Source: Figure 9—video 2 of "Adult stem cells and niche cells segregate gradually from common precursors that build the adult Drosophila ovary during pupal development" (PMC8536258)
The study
The authors use cell lineage tracing, fixed samples and live imaging of pupal Drosophila ovaries to ask where the somatic cells of the adult ovary come from. Developing ovarioles contain a germarium, with germline cysts and somatic cells, and a stalk of somatic cells posterior to it.

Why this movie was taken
It follows one selected somatic cell around the time the first egg chamber forms. A dissected live ovary, 48 h after puparium formation at the start, was imaged every 15 min for 14 h 45 min. All cells carry ubi-GFP (green, mostly seen in nuclei); the paper says germline cyst nuclei are larger and paler green than somatic nuclei. There is one panel, showing individual z-planes rather than a projection, so the plane may change between frames. The red arrow marks the tracked cell; any white asterisk is also an annotation by the authors. The printed clock is hours:minutes. No scale bar is visible in the frames supplied.

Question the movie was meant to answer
What does the marked cell do over time, and where is it relative to the germline cyst and its neighbours?

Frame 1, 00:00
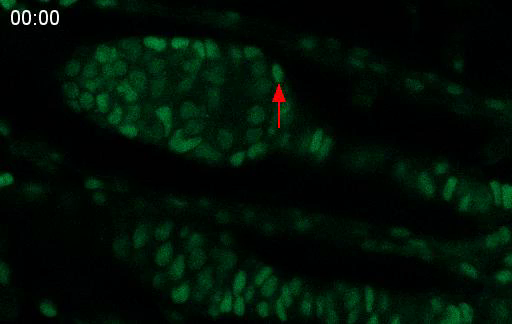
These pupal ovarioles are assembling their first egg chambers from two tissues: germline cysts and the somatic cells that must enclose them. In the adult fly, stem cells in the germarium produce cysts and follicle cells continuously, and follicle cells wrap each cyst into an epithelium before it buds off, joined to its neighbours by stalk cells. At 48 h after puparium formation this production line is still being built, and it is not obvious which somatic precursors cover the first cyst. Tracking one cell tests whether it keeps its place, moves over the cyst, or joins the stalk.

The ubi-GFP nuclei show a swollen germarium whose rounded anterior end is packed with nuclei. Larger, paler nuclei toward its posterior are probably germline cysts, with brighter, often flattened somatic nuclei along the rim. The marked cell sits at the posterior shoulder of this rim, its nucleus elongated along the germarium surface, so it appears to lie just outside the most posterior cyst. Behind the germarium, narrow somatic nuclei lie across a tapering stalk, probably reflecting cells packed or intercalated there. No separate egg chamber is visible in this plane. The thin files of nuclei between ovarioles are probably sheath cells.

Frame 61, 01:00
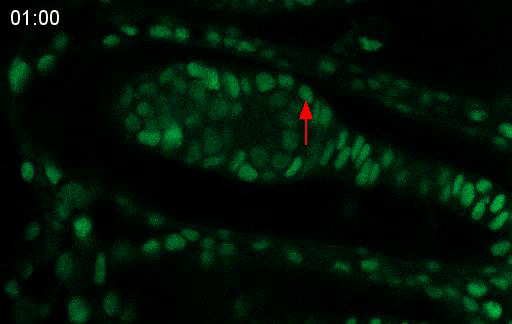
The marked somatic cell keeps its place over this first hour: it stays on the posterior shoulder of the germarium, against the most posterior cyst, neither entering between germline cells nor joining the stalk. The whole ovariole shifts in the field, but the cell's nucleus remains next in line behind the same row of rim nuclei, so most of its displacement is carriage with the tissue. Its nucleus stays oval and undivided, tilting with the curved surface, as expected if the cell is attached to the cyst and its neighbours rather than migrating freely.

The plane at 01:00 cuts the germarium-stalk junction better, and somatic nuclei now continue from just behind the marked cell into obliquely stacked stalk nuclei. The earlier gap there was therefore probably a matter of focal plane, not missing cells. The marked cell thus lies near a boundary: cells anterior to it line the cyst, while those posterior lead into the stalk. Which side it will contribute to is not yet settled.

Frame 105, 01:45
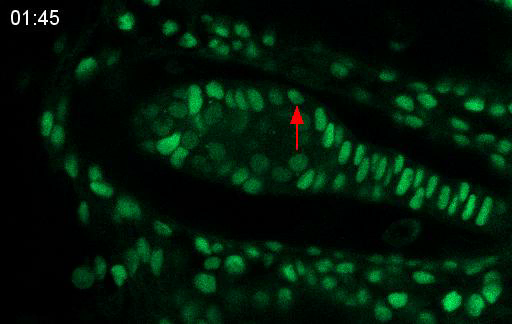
The marked cell is still on the surface of the most posterior cyst, so over these 45 minutes it neither joins the stalk nor moves inward among the germline. Its small oval nucleus stays undivided, just behind the rim row and outside large, pale nuclei that are probably germline. Holding this position while the ovariole shifts fits a cell anchored to the cyst and its neighbours, though nuclei alone cannot show those contacts.

The stalk now appears as a nearly unbroken stack of narrow somatic nuclei lying across its axis, in places staggered two deep. It looked patchy 15 minutes earlier and the sheath nuclei changed at the same time, so this reflects a better plane, not rapid growth. Such packing suggests flattened cells interleaving; in adult ovaries, stalk cells intercalate into a single file. The stack runs up to the cyst's posterior edge, so these cells could supply its covering, but none is seen moving onto it yet.

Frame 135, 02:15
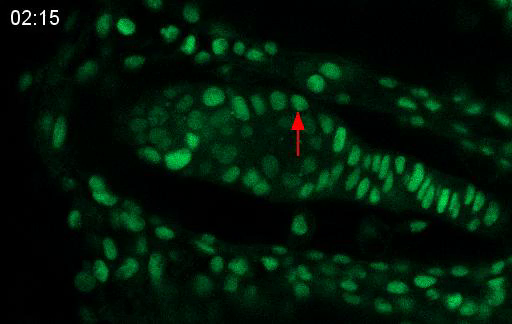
The marked somatic cell holds its place in the cyst's outer layer. It keeps much the same spacing from the rim nucleus in front and the first nucleus behind, so the row seems to be carried as a unit. Its nucleus changes outline slightly but stays single, with no sign of division or of slipping inward. Over two hours, this argues against rapid migration and fits a cell held by its neighbours or the cyst surface, although a slow drift along the rim would not yet show.

Behind it, narrow somatic nuclei now form a fuller oblique array around the cyst's posterior end and lead straight into the stalk. These cells may be packing against the cyst to become part of its covering, but a different z-plane could also bring them into view, since other rim nuclei swap in and out too. There is still no constriction separating an egg chamber from the germarium, so the marked cell's final position remains open.

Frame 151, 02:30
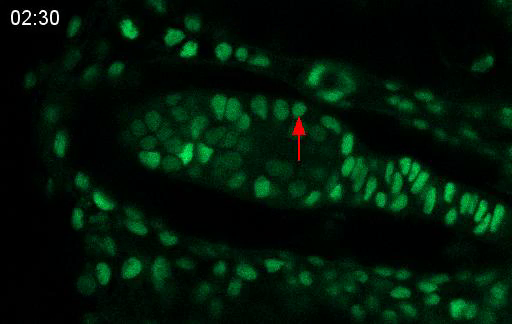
The marked somatic cell stays in the single row lining the cyst. Its nucleus remains undivided, just behind the same rim neighbour. It looks smaller and rounder, but a shallower optical cut through it could explain that. The distance to the next nucleus behind is unchanged, at about two nuclear lengths, although that nucleus now lies along the curved shoulder. So the rim cells are not yet visibly spreading over the cyst.

Somatic nuclei now trace a clearer arc from this shoulder around the cyst's posterior end, with crowded stalk nuclei directly behind. The arc suggests a posterior covering continuous with both the rim and the stalk, although many nuclei changed at once, so the plane has shifted. The fuller array at 02:15 has thinned on one side, which weakens the idea that it showed cells moving in. Farther forward, two rim nuclei are now tightly apposed, from either packing or division; this interval cannot distinguish them.

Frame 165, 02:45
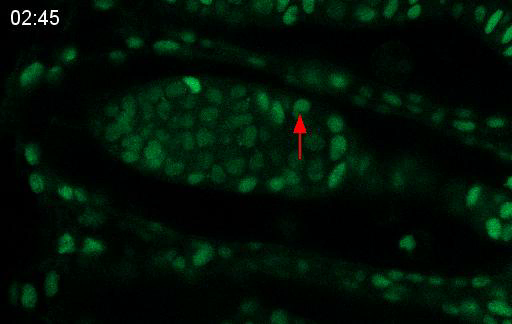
The marked somatic cell remains in the cyst's outer layer, still single and just outside the pale germline nuclei. Its nucleus looks larger and slightly indented, which supports the idea that its small, round outline at 02:30 came from a shallow optical cut, not real shrinkage. The spacing to the rim nuclei on both sides is a little wider, but different cells may now be in view, so this is weak evidence for spreading.

Most of the stalk array and the sheath nuclei change together in this one step. The stalk has therefore dropped out of the plane, with only blurred nuclei left behind the cyst; its cells have not dispersed. This section still shows three bright somatic nuclei lined across the cyst's posterior end, with pale germline nuclei directly in front. Seeing the arc at another depth strengthens the case for a somatic posterior cap, probably an early part of the covering. The marked cell lies at the side of the cyst, anterior to this cap. The apposed pair farther forward can no longer be followed, so division there remains untested.

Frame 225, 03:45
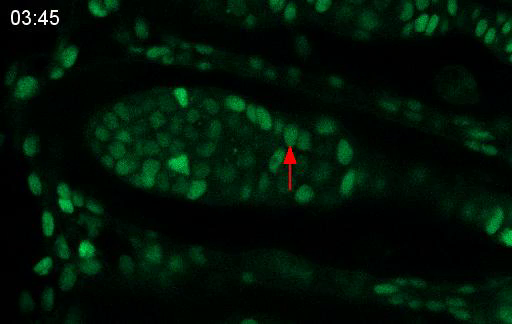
The posterior germline cyst is beginning to move out past the marked somatic cell. The posterior cap now lies about half again as far behind the cell as at 02:45, while the cell stays about as far from the germarium's anterior tip as before. Pale, probably germline nuclei now lie behind the cell where cap and shoulder cells were close. The cell is therefore being left at the cyst's anterior side more than it is migrating forward, though plane changes make the exact distance uncertain.

From 03:00, bright elongated somatic nuclei turn in from the rim between this cyst and the germline ahead, probably an early partition. Versions of this row recur despite plane changes, so it is probably real, though it may have existed earlier outside the plane. The marked cell sits where the row meets the rim, deeper than at 02:45. Almost all of that shift came in one 15-minute step with a focus change. The paler nucleus now beside it is not evidence of division. The cap persists, and no pinching off is visible.

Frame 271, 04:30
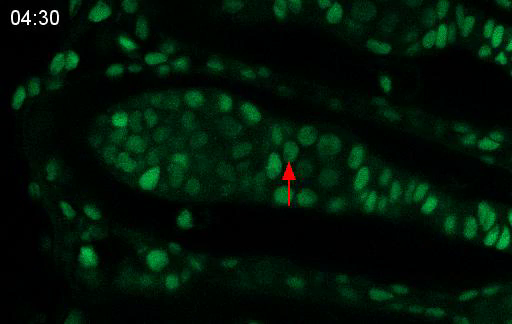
The posterior cyst continues to advance past the marked somatic cell, which remains beside the partition at the cyst's anterior face. The posterior cap is now roughly twice as far behind the cell as it was at 02:45, with several pale germline nuclei in between, while the cell has not moved away from the germarium's anterior tip. This favours the cyst pushing into somatic territory over the cell migrating forward.

The cell's nucleus is single and now lies closer to the elongated somatic nucleus deeper in the partition, with two nuclei between it and the surface. This approach happened in essentially one 15-minute step, between 04:00 and 04:15, as the imaged plane also changed, so inward movement between the cysts is possible but not established.

The cap keeps its two bright nuclei. Stacked stalk nuclei reappear directly behind it as the focus changes, so cap and stalk look continuous. A large, round nucleus, probably germline, lies near the cyst's side, where the somatic covering may be thin or incomplete.

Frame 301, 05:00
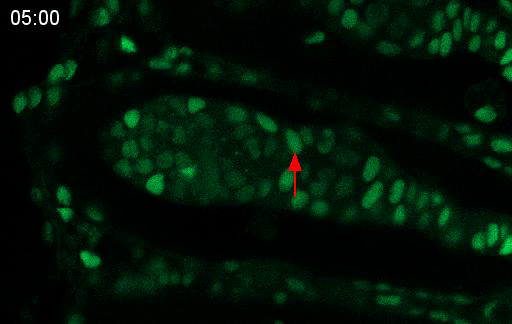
The marked somatic cell now lies at the outer end of the row bordering the posterior cyst's anterior face, so there is no sustained inward movement. Its gap to the elongated nucleus deeper in the row nearly doubles by 04:45, then holds at 05:00. Because that jump accompanied a focus change, which also made the nucleus look brighter and longer, the closer spacing at 04:30 was probably at least partly an effect of the imaged plane; a real retreat cannot be excluded.

At both later times the nucleus is single and tilted inward, following the last rim nuclei ahead of it. This places the cell at the corner where the covering turns in between cysts, in line with the deeper row rather than behind it. The distance from the row to the posterior cap stays about the same over these 30 minutes, so the cyst's advance is not visible in this short interval. The partition persists, with a gap between its nuclei in this plane, and no constriction is visible.

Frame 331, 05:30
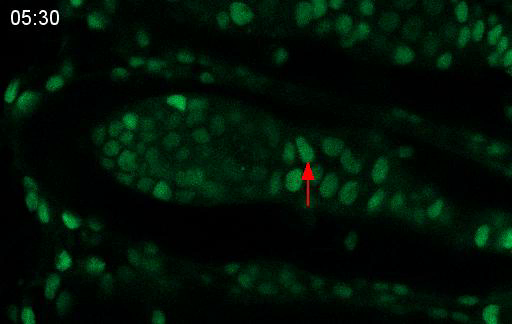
The posterior cyst now looks more fully wrapped in somatic cells, which probably form an early follicular covering that still joins the stalk. At 05:15 large, pale germline nuclei sit inside a nearly continuous border: the partition in front, small somatic nuclei along both sides, and the posterior cap behind. By 05:30 the focus has moved toward one face of the cyst, and several compact oval nuclei, probably somatic, lie where the pale ones were. They need not have just moved in, but they suggest that the cyst's face is covered as well as its edges. This weakens the earlier suspicion of a thin or incomplete side.

The marked cell keeps its corner position at the outer end of the anterior partition, its single nucleus narrower at 05:15 and still pointing inward. A small, dim nucleus lies directly behind it at 05:15, separate from it. The gap to the deeper partition nucleus holds at 05:15 and shrinks at 05:30, but only with the focus change, so insertion is not established. No pinching off is visible.

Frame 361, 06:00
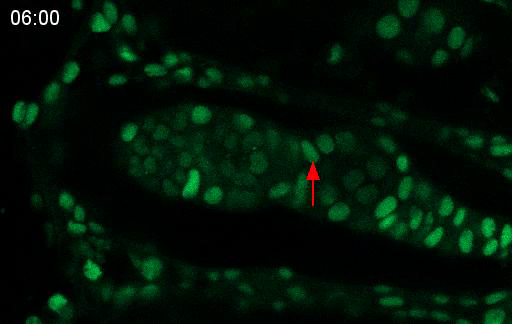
The posterior cyst now shows clearly as a germline core inside a somatic shell, probably the first egg chamber taking shape, and almost all of it now lies behind the marked cell. At 06:00 the section passes back through its interior. Several large, pale germline nuclei lie between the anterior partition and a curved row of about five bright somatic nuclei at the posterior end. This row reaches well up one side, making the cap more complete than earlier sections showed. Seeing germline here again supports the idea that the compact nuclei at 05:30 lay over the cyst's face rather than having replaced it.

The marked cell stays at the outer end of the partition, its undivided nucleus tilted inward and its gap to the deeper nucleus little changed. A rounded nucleus abuts it posteriorly. A similar one lay there at 05:15 while the marked nucleus was intact, so it is a covering cell returning to the plane, not a daughter. Behind the cap, stalk cells are still two or three abreast, so they have not resolved into a single file. The cyst remains broadly joined to both germarium and stalk.

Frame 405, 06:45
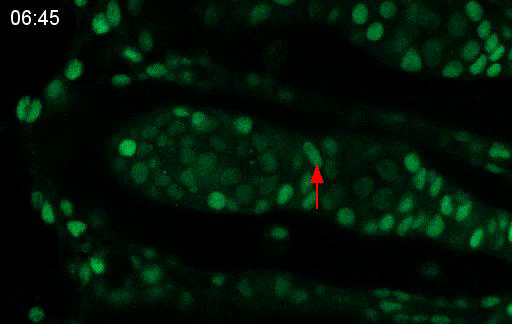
The partition between the posterior cyst and the germarium is holding and now looks more continuous, with the marked somatic cell forming its outer end. The cell's nucleus stays single at the same corner, and by 06:45 it is long and tilted inward, nearly in line with two somatic nuclei that run across toward the opposite rim. The gap to the deeper nucleus is smaller, but as the focus shifted too, this could be better sectioning rather than insertion. The rounded neighbour behind it fades while the marked nucleus persists, supporting its identity as a separate covering cell.

Posteriorly, one cap cell may have divided. Where a bright oval nucleus lay at 06:00, a large, diffuse signal appears at 06:15, as if nuclear GFP had spread through a rounded mitotic cell; smaller nuclei occupy the area afterward. A refocus could look the same, and no chromosomes or daughter pair can be followed. The cap still encloses pale germline nuclei and runs into a multi-row stalk, without pinching.

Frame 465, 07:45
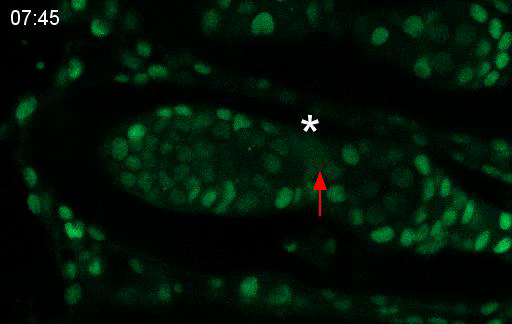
The marked somatic cell has lost its compact nuclear signal at the outer corner of the partition, and it may have entered mitosis. Through 07:30 its nucleus stays single, bright and tilted inward. At 07:45 that nucleus is gone, and a broad, faint GFP haze fills the same corner. Nuclear envelope breakdown would do this, releasing nuclear GFP into a rounded cell. The rounded neighbour just behind stays sharp, which favours a change in the cell itself. However, the haze is not a clearly bounded rounded cell and several rim nuclei change, so a shift of plane remains a serious alternative. The authors' new asterisk falls here and may flag the event, but no chromosomes or daughters are visible yet.

That neighbour dimmed at 06:45 but brightened again by 07:15 while the marked nucleus was still intact, so its fading was focal and it is a separate covering cell. Pale germline nuclei remain enclosed between partition and posterior cap, which still joins a multi-row stalk. The tissue at the partition is now slightly slimmer than at 06:45, without a distinct notch.

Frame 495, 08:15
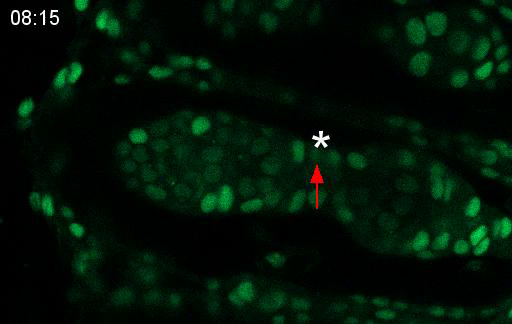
The boundary between the posterior cyst and the germarium now sits in a shallow waist, the first clear sign of the egg chamber separating. At 08:00 and 08:15 the tissue narrows between somatic nuclei on both sides, and the cyst swells behind it around several pale germline nuclei. At the marked cell the tissue is about a fifth narrower than at 04:30, whereas the germarium ahead is less than a tenth narrower, so the waist is unlikely to come only from the chosen plane.

The marked cell's mitosis is possible but not confirmed. At 08:00 its corner holds only diffuse signal. At 08:15 a small, dim nucleus lies at the arrow, next to another of the same size just behind. The covering cell that lay behind it before is still present as a brighter, larger nucleus farther back, so the small adjacent nucleus is an addition to this section. Two small, equal nuclei are what a recent division would leave, but their separation was not seen, and a rim cell entering the plane would look similar. A bright elongated nucleus also appears just in front. The posterior cap still encloses the germline and continues into the stalk.

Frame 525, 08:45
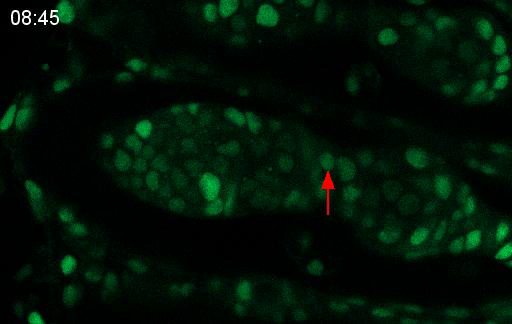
The marked somatic cell is still at the anterior-side corner of the posterior cyst, and it has either divided or returned to the plane. At 08:30 a compact nucleus is back at the arrow, about a quarter smaller in section than before 07:45. A second nucleus of the same size lies directly behind it, with the earlier, larger covering cell beyond. Both small nuclei look larger and the marked one brighter than at 08:15, as daughters re-importing nuclear GFP would. The asterisk disappears as the signal returns, which fits a flagged division but also a period when the cell was hard to see. No chromosomes or splitting were caught, so division is plausible and unproven.

By 08:45 the marked nucleus is rounder and lies slightly further inside the surface, but its front neighbour is lost from view, so inward movement is not established. The cell sits at the waist, in line with somatic-looking nuclei running toward the opposite rim in front of pale germline nuclei. The waist has deepened since 08:00, to about two-thirds of the width here at 04:30, so the tissue between cyst and germarium is narrowing.

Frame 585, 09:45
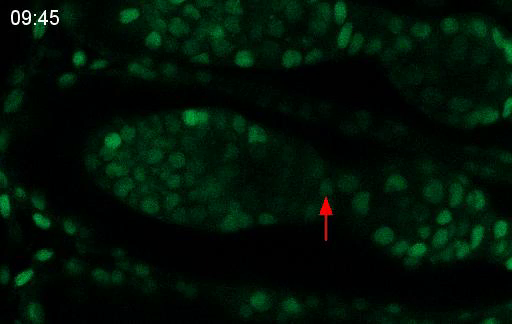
The marked somatic cell now sits in a narrowing neck between the posterior cyst and the germarium, probably as part of the tissue that will separate them. At 09:00 its single, rounded nucleus lies at the base of a clear notch, while several upright somatic nuclei line the opposite rim as it narrows toward the same neck. Somatic cells thus approach the boundary from both sides, although none is seen moving in. By 09:45 the neck is little more than half as wide as the same region at 04:30. The germarium ahead is no narrower, so this is shaping of the junction, although what force narrows it is not shown.

From 09:15 the section grazes the posterior cyst, showing mainly compact, probably somatic covering nuclei. The marked nucleus dims, as do its neighbours, so this is loss of focus or signal rather than division or death. By 09:45 the cell appears nearer the middle of the neck, which the narrowing itself would produce, though the new plane also contributes. Ahead of it, a region with few bright nuclei and some large, faint ones is probably the next germline cyst.

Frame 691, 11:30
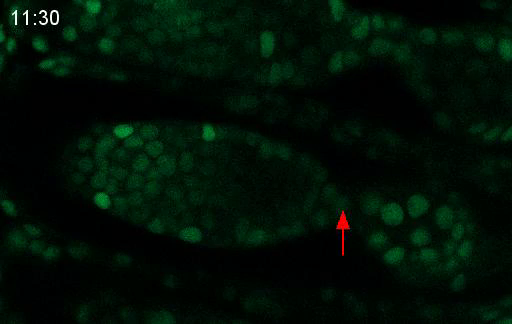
The first egg chamber is now nearly a separate unit, joined to the germarium by a narrow neck where the marked somatic cell sits. From 10:30 to 11:00 the section passes through the posterior cyst's interior again. Somatic nuclei form an almost complete ring around paler, probably germline nuclei, and one or two line the anterior face just behind the neck. This is the clearest view yet of a covering on all sides, though the section cannot prove it is sealed.

The marked nucleus stays in the neck across these planes, which supports the shift away from the rim suggested at 09:45. It is faint but single, between the germarium's tapering end and the chamber's anterior wall. It may become part of the connection between them, as stalk cells do in adult ovaries, but its fate is not yet shown. The neck stays at little more than half its 04:30 width throughout, while the germarium ahead is no narrower. Most of the narrowing therefore happened by about 09:45, with little further change here. By 11:30 the section probably grazes the chamber's face, where compact covering nuclei replace the pale interior.

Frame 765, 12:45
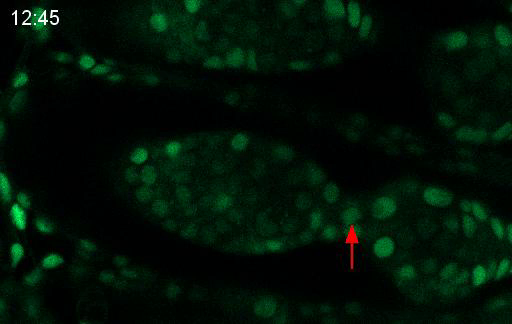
The marked somatic cell now looks like a bridge between two units, its single nucleus lying in the narrow neck between germarium and first egg chamber. It stays there, faint and undivided, from 11:45 to 12:30. When the focus changes at 12:45 it appears compact and clearer, so the brightening says nothing about its state. The nucleus spans only about a third of the neck's width, so other cells probably share the connection. Small somatic nuclei line the germarium's posterior end in front of it, and two large, bright nuclei, probably somatic, stand along the chamber's anterior face behind it. The cell seems to belong to neither layer, which strengthens the idea that it is becoming a connecting, stalk-like cell, though a later move into the chamber's covering remains possible.

The chamber again shows faint interior nuclei, probably germline, within a somatic border. Narrow nuclei stacked at its posterior end indicate that it is still joined to cells behind. The neck keeps about the same width across several planes, and the chamber has not detached.

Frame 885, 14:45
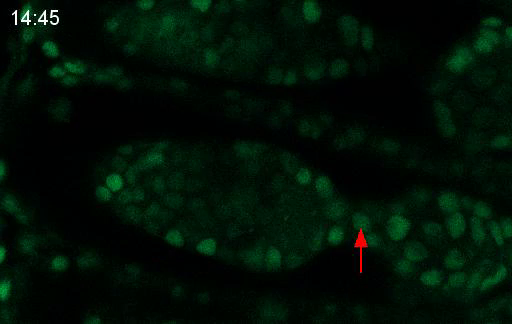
The marked somatic cell finishes the movie between the germarium and the first egg chamber, a position that best fits a forming interfollicular stalk. At 13:00 and again from 13:45 to 14:45 its single nucleus lies about two nuclear lengths from the large, bright nucleus on the chamber's anterior face, so it does not join that covering. At 13:15-13:30 that nucleus is blurred or out of plane and the distance cannot be judged. The marked nucleus appears elongated at 13:15 but round again by 13:45, more likely tilting or a different optical cut than division.

Other small somatic nuclei lie beside it in the neck, most clearly at 13:15-13:30 and 14:15, so the connection is probably a small group of cells not yet in single file. The neck ends about half as wide as the same region at 04:30 and little different from 11:30.

Over 14 h the cell has gone from the cyst's side to this junction as the cyst moved out behind it. The chamber remains attached, and without an identity marker a stalk fate remains an inference from position.

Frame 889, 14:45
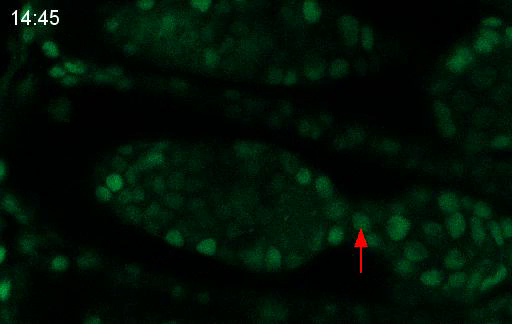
The marked somatic cell has not changed, because the clock is still at 14:45 and this is the same final time point held on screen. No biological time has passed, so the unchanged nuclei are not further evidence that the cell is stable or anchored.

The system is therefore left where the last note put it. The cell's single nucleus lies in the neck between the germarium's posterior somatic nuclei and the large nucleus on the first egg chamber's anterior face, and the two units are still joined. A place in a forming stalk remains the best fit. The cell could still be drawn into the chamber's covering or stay with the germarium, and choosing between these would need longer tracking or a stalk or follicle-cell marker.

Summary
A first egg chamber forms when somatic cells enclose a germline cyst and separate it from the germarium while keeping a cellular link. At 00:00 the marked somatic cell lies on the posterior shoulder of the germarium, beside the posterior cyst, with stacked somatic cells leading into the stalk. By 02:45 somatic nuclei cap the cyst posteriorly. From about 03:00 the cyst moves posteriorly past the cell: the cap is roughly twice as far behind it by 04:30-05:00, while its distance from the germarium tip barely changes. Others border the cyst anteriorly, with the marked cell at the outer corner of this partition. By 06:00 pale, probably germline nuclei lie mostly behind the cell, inside a somatic shell continuous with a multi-row stalk. The junction at the cell then narrows, clearly from about 07:30, to little more than half its 04:30 width by about 09:45, while the germarium ahead does not shrink to match. An almost complete somatic ring is seen by 10:30-11:00. At 14:45 the chamber is nearly separate but still attached.

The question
The movie answers this largely. The marked cell begins beside the posterior cyst (00:00-02:45), lies at its anterior corner (06:00), and ends in the neck between germarium and chamber (08:45-14:45). It never visibly joins the posterior cap or stalk. Its position relative to the cyst changes mainly because the cyst passes it. Division is plausible but unproven: the nucleus is replaced by haze at 07:45-08:00, then a smaller one appears at 08:15-08:30 beside an equal-sized nucleus, with the previous neighbour still present. A plane change could mimic this, and identity across the gap rests on the authors' full stacks. Its final fate is unresolved.

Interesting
1. The cyst pushes out into posterior somatic cells while the marked cell stays near the germarium. In the authors' 3D reconstruction of this ovary, the cyst advances by nearly its own length relative to a cell that matches this one in position, between about 03:00 and 08:00. Later work describes the same route: the most posterior cyst moves into extra-germarial somatic cells, which cover it (PMC13291918), unlike adult budding. Fairly sure of the movement; whether the cyst is pushed or migrates is unknown. Test with germline and somatic membrane markers and full z-stacks.

2. Cap and stalk nuclei form a continuous, multi-row array (06:00). In the companion movie of this ovary, a basal stalk cell ends on the budded cyst, and most such cells are reported to become follicle or adult basal stalk cells of the first chamber (PMC13291918). Fairly sure that some are recruited, though not from this movie alone; photoconvert cells behind the cyst and follow them with follicle and stalk markers.

3. The marked cell ends in the neck with a few others, apart from the chamber's anterior nuclei. Cells beside the germarium's last cyst may found the first interfollicular stalk, or later join the germarium or chamber. In adults, stalks form as two rows of cells intercalate into one (PMC6918751), and polar cells, specified by Notch, induce stalk fate through Upd (PMC5665863). Low to moderate confidence; track longer with a stalk marker, and perturb Notch or JAK-STAT signalling.

